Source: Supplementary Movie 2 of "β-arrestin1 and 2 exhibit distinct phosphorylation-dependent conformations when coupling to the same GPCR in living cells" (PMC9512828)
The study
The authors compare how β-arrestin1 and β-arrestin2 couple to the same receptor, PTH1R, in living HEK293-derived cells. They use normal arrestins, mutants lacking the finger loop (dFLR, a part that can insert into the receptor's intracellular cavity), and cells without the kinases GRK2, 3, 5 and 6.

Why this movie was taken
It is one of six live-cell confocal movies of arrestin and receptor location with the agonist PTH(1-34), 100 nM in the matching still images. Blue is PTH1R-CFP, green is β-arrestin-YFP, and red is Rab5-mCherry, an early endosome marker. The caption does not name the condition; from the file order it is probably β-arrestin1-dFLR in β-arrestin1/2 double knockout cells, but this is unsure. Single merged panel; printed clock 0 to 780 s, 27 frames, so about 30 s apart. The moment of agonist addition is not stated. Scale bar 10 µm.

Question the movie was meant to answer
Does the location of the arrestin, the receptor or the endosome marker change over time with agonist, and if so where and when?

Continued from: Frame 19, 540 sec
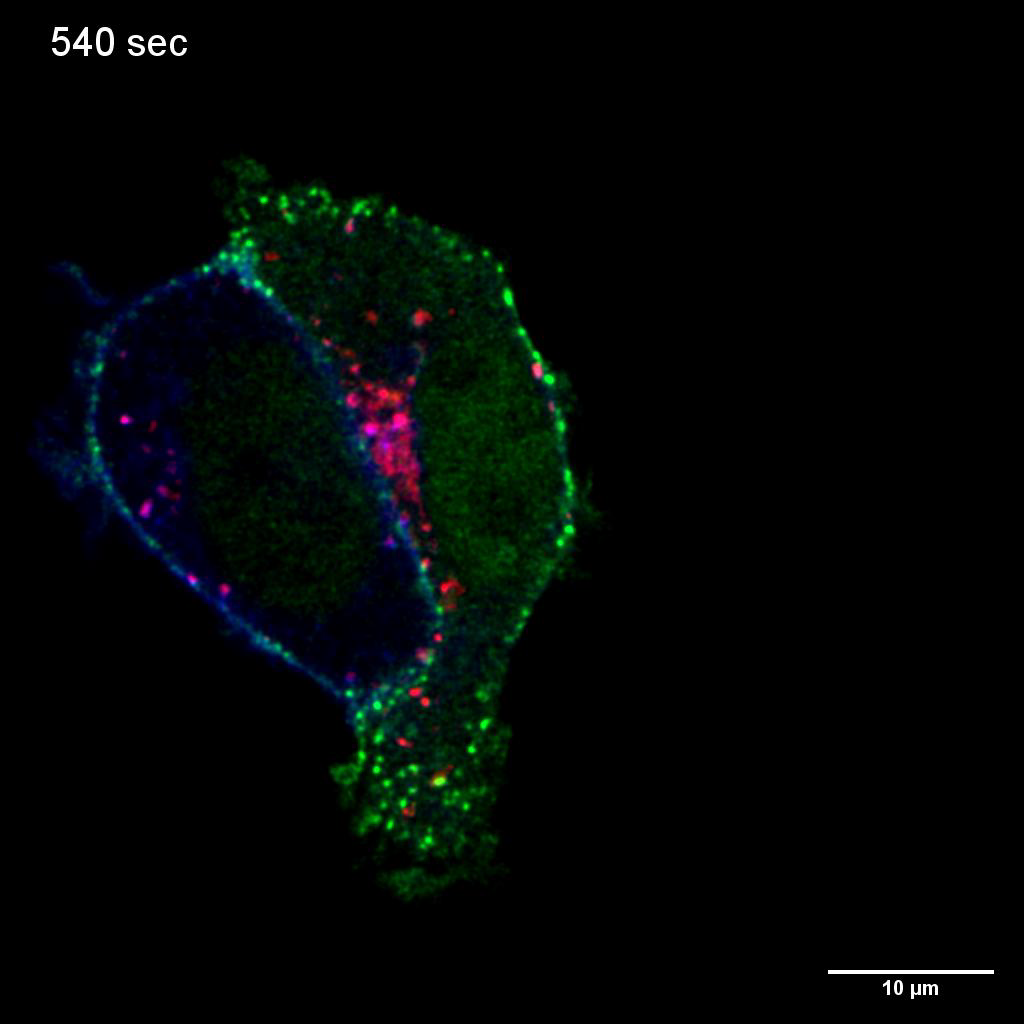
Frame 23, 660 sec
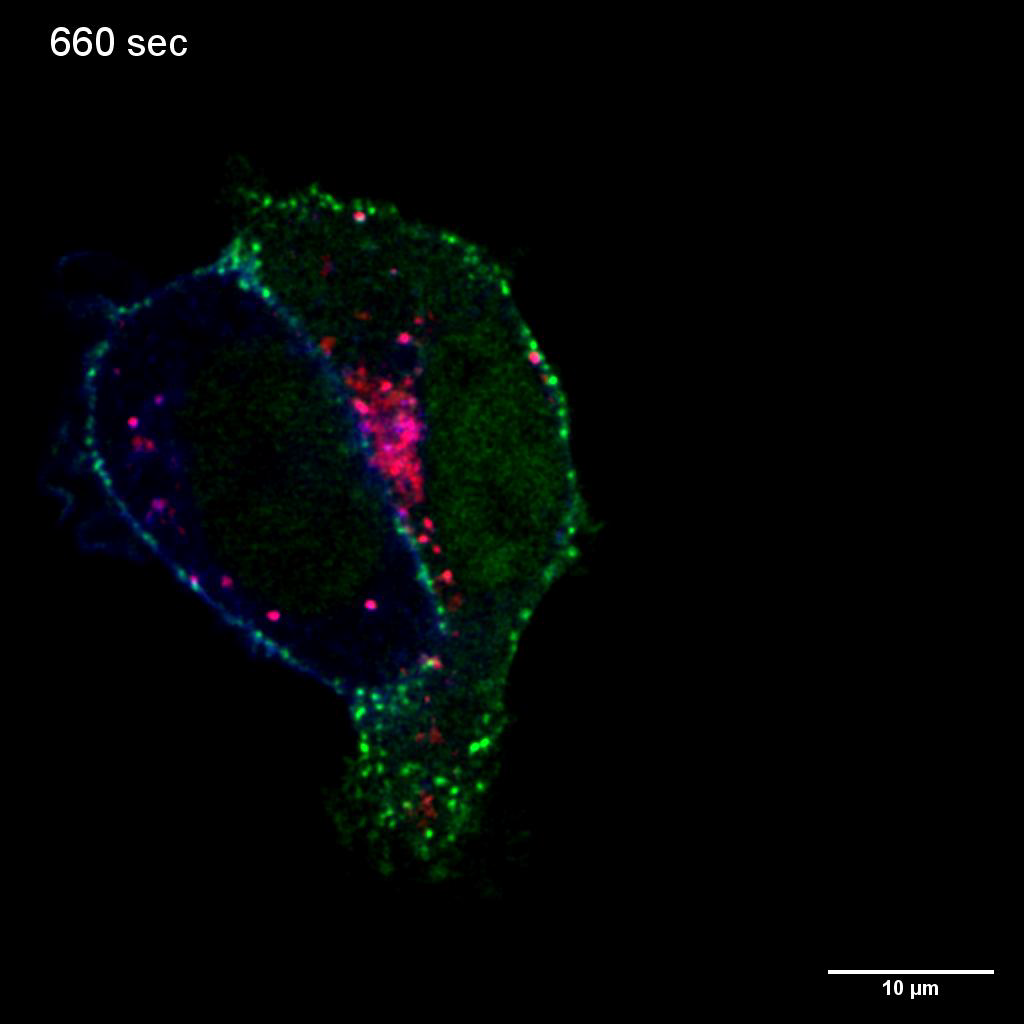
PTH1R stays concentrated in Rab5 endosomes while β-arrestin stays almost entirely at the surface. In the arrestin-poor cell, the number of receptor-positive endosomes changes little, but several look larger and brighter. One becomes a two-lobed body at 570 to 600 s and a single large, bright one at 630 s, then dims at 660 s. Rab5-driven fusion could concentrate receptor this way, but vesicles drifting through focus would look similar. Two bright endosomes then appear in the lower cytoplasm within 30 s, so they probably moved into the section rather than formed there. None carries visible arrestin.

In the arrestin-rich cell, a receptor-rich endosome sits just above the perinuclear group from 570 s, but it may not be the receptor-poor one seen near there at 540 s. The group itself does not gain receptor relative to Rab5, so net receptor delivery to it is not shown. A Rab5-receptor endosome repeatedly approaches the upper membrane and looks triple-labelled at 600 and 660 s. At 630 s, when it lies farther inside, it keeps only a faint arrestin signal. Contact with surface beads therefore explains most of the overlap, but a small amount of arrestin riding with receptor cannot be excluded.

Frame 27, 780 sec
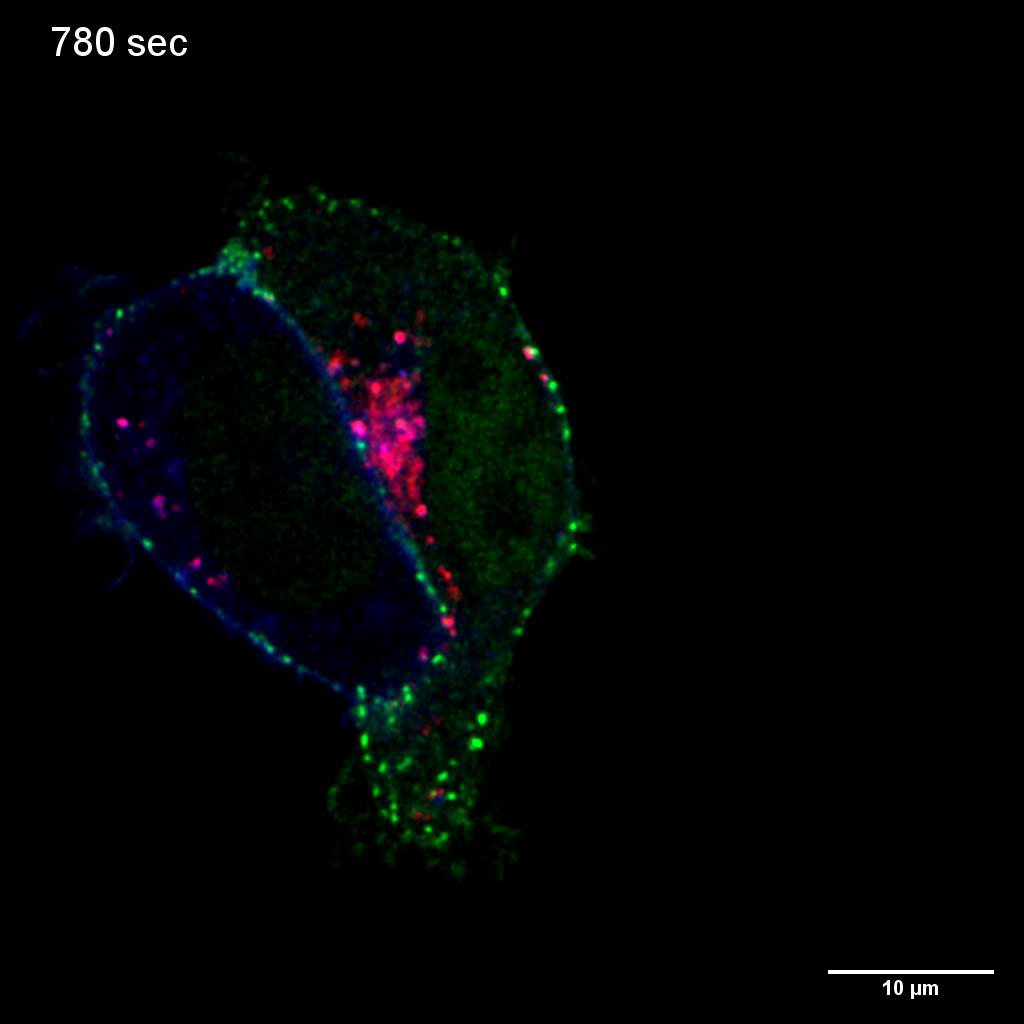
The system ends in the same divided state: β-arrestin holds at the plasma membrane while PTH1R stays in Rab5 endosomes with little or no visible arrestin. Surface beads are dimmer along the arrestin-rich cell's upper edge by 780 s, but the nuclei fade as well and neither cytosol nor endosomes gain arrestin, so bleaching and defocus explain this better than release. The endosome that looked triple-labelled at 660 s keeps only weak arrestin while still near the membrane at 690 to 750 s, and is no longer seen there at 780 s. Its strong overlap thus depended mainly on contact with beads. The Rab5-receptor endosome at the outer bead line likewise remains docked beside beads, more than eight minutes after it appeared.

In the arrestin-poor cell, receptor-positive endosomes gather near the lower free edge by 690 s, then appear as paired bodies and shrink, which fits tethering or drift through focus better than fusion. In the perinuclear group, receptor briefly outlines a ring-like endosome, probably an enlarged one seen in section. Hardly any Rab5 is left at the extension tip.

If this is dFLR, the finger loop is dispensable for recruitment and clustering, but perhaps helps arrestin stay with receptor after uptake. The companion movie that is probably wild-type β-arrestin1 fits this, since there arrestin and receptor fill many Rab5 endosomes within two to four minutes.

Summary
PTH1R sits in the plasma membrane. When PTH activates it, GRKs phosphorylate its tail, and β-arrestin then binds and normally brings the receptor to clathrin-coated pits. At clock 0, β-arrestin was mostly soluble and PTH1R lined both cells. By 30 s arrestin formed surface spots in both cells, faintly in the arrestin-poor one, and by 60 s recruitment was strong and the cytosol depleted. The nuclei drained more slowly. Between 120 and 180 s the bound arrestin gathered into beads, probably in coated pits, and from then on the response held near a plateau. Beads dimmed to about half by 780 s, much as YFP does in the companion movie without recruitment, so bleaching explains most of it.

Receptor-positive Rab5 endosomes were present from the start. In the arrestin-poor cell they became easier to find from about 360 s, without clear arrestin once away from the membrane. In the arrestin-rich cell a few endosomes carried arrestin weakly or only next to beads. This fits arrestin letting go before or soon after uptake, but constitutive receptor traffic could look the same.

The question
The movie answers this partly. Arrestin clearly relocates from the cytosol to the plasma membrane within 30 to 60 s (compare 0 with 60 s) and stays there in beads through 780 s. Receptor probably enters Rab5 endosomes later (360 to 780 s), but some were receptor-positive at 0 s, and fading CFP prevents measuring surface loss. Rab5 endosomes redistribute in one place: the extension tip loses most of its Rab5 signal, especially between 180 and 300 s, and more endosomes lie in the neck, while the perinuclear group is steady. Focus may contribute, and there is no link to PTH.

The companion movies help, although their conditions are inferred from file order. In Movie 1, probably wild-type β-arrestin1, the share of Rab5 spots with arrestin rises from about 13 to 43% by 240 s, whereas here it stays between 4 and 19%. In Movie 3, probably β-arrestin1 without GRKs, arrestin stays mainly in the cytosol and nucleus. Arrestin is shut out of most nuclei in Movies 4 to 6, as expected of β-arrestin2, so this movie is probably β-arrestin1-dFLR. On that reading, the finger loop is dispensable for recruitment but helps arrestin stay with receptor into endosomes. Agonist timing is unstated, and one field per condition is thin evidence.

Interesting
First, arrestin beads persist at the surface for over ten minutes, whereas coated pits in other cells usually last a minute or so. Pits could be stalled, new ones could keep replacing old ones, or arrestin could stay in pits after receptor leaves. I am confident of the persistent pattern, but not of single-bead lifetimes. TIRF imaging with labelled clathrin and dynamin, plus FRAP of arrestin and receptor, would separate these.

Second, the cell contact is receptor-rich but gains arrestin mainly near its ends, at once at the upper end (60 s) and later at the lower one (180 to 240 s), with little at its middle. PTH may penetrate slowly, or contacts may have few pits. I am moderately sure of the pattern, although two membranes overlap there. Fluorescent PTH and a clathrin marker would test both ideas.

Third, nuclear arrestin outlasts the cytosolic pool: in the arrestin-rich cell the nucleus goes from about 0.6 to 2 times the cytosol by 300 s. Nuclear export may limit the last recruitment. I am sure of the lag, but after about 180 s nuclear fading is hard to tell from bleaching. Photoactivating nuclear arrestin, with and without an export block, would test whether it reaches surface receptor.

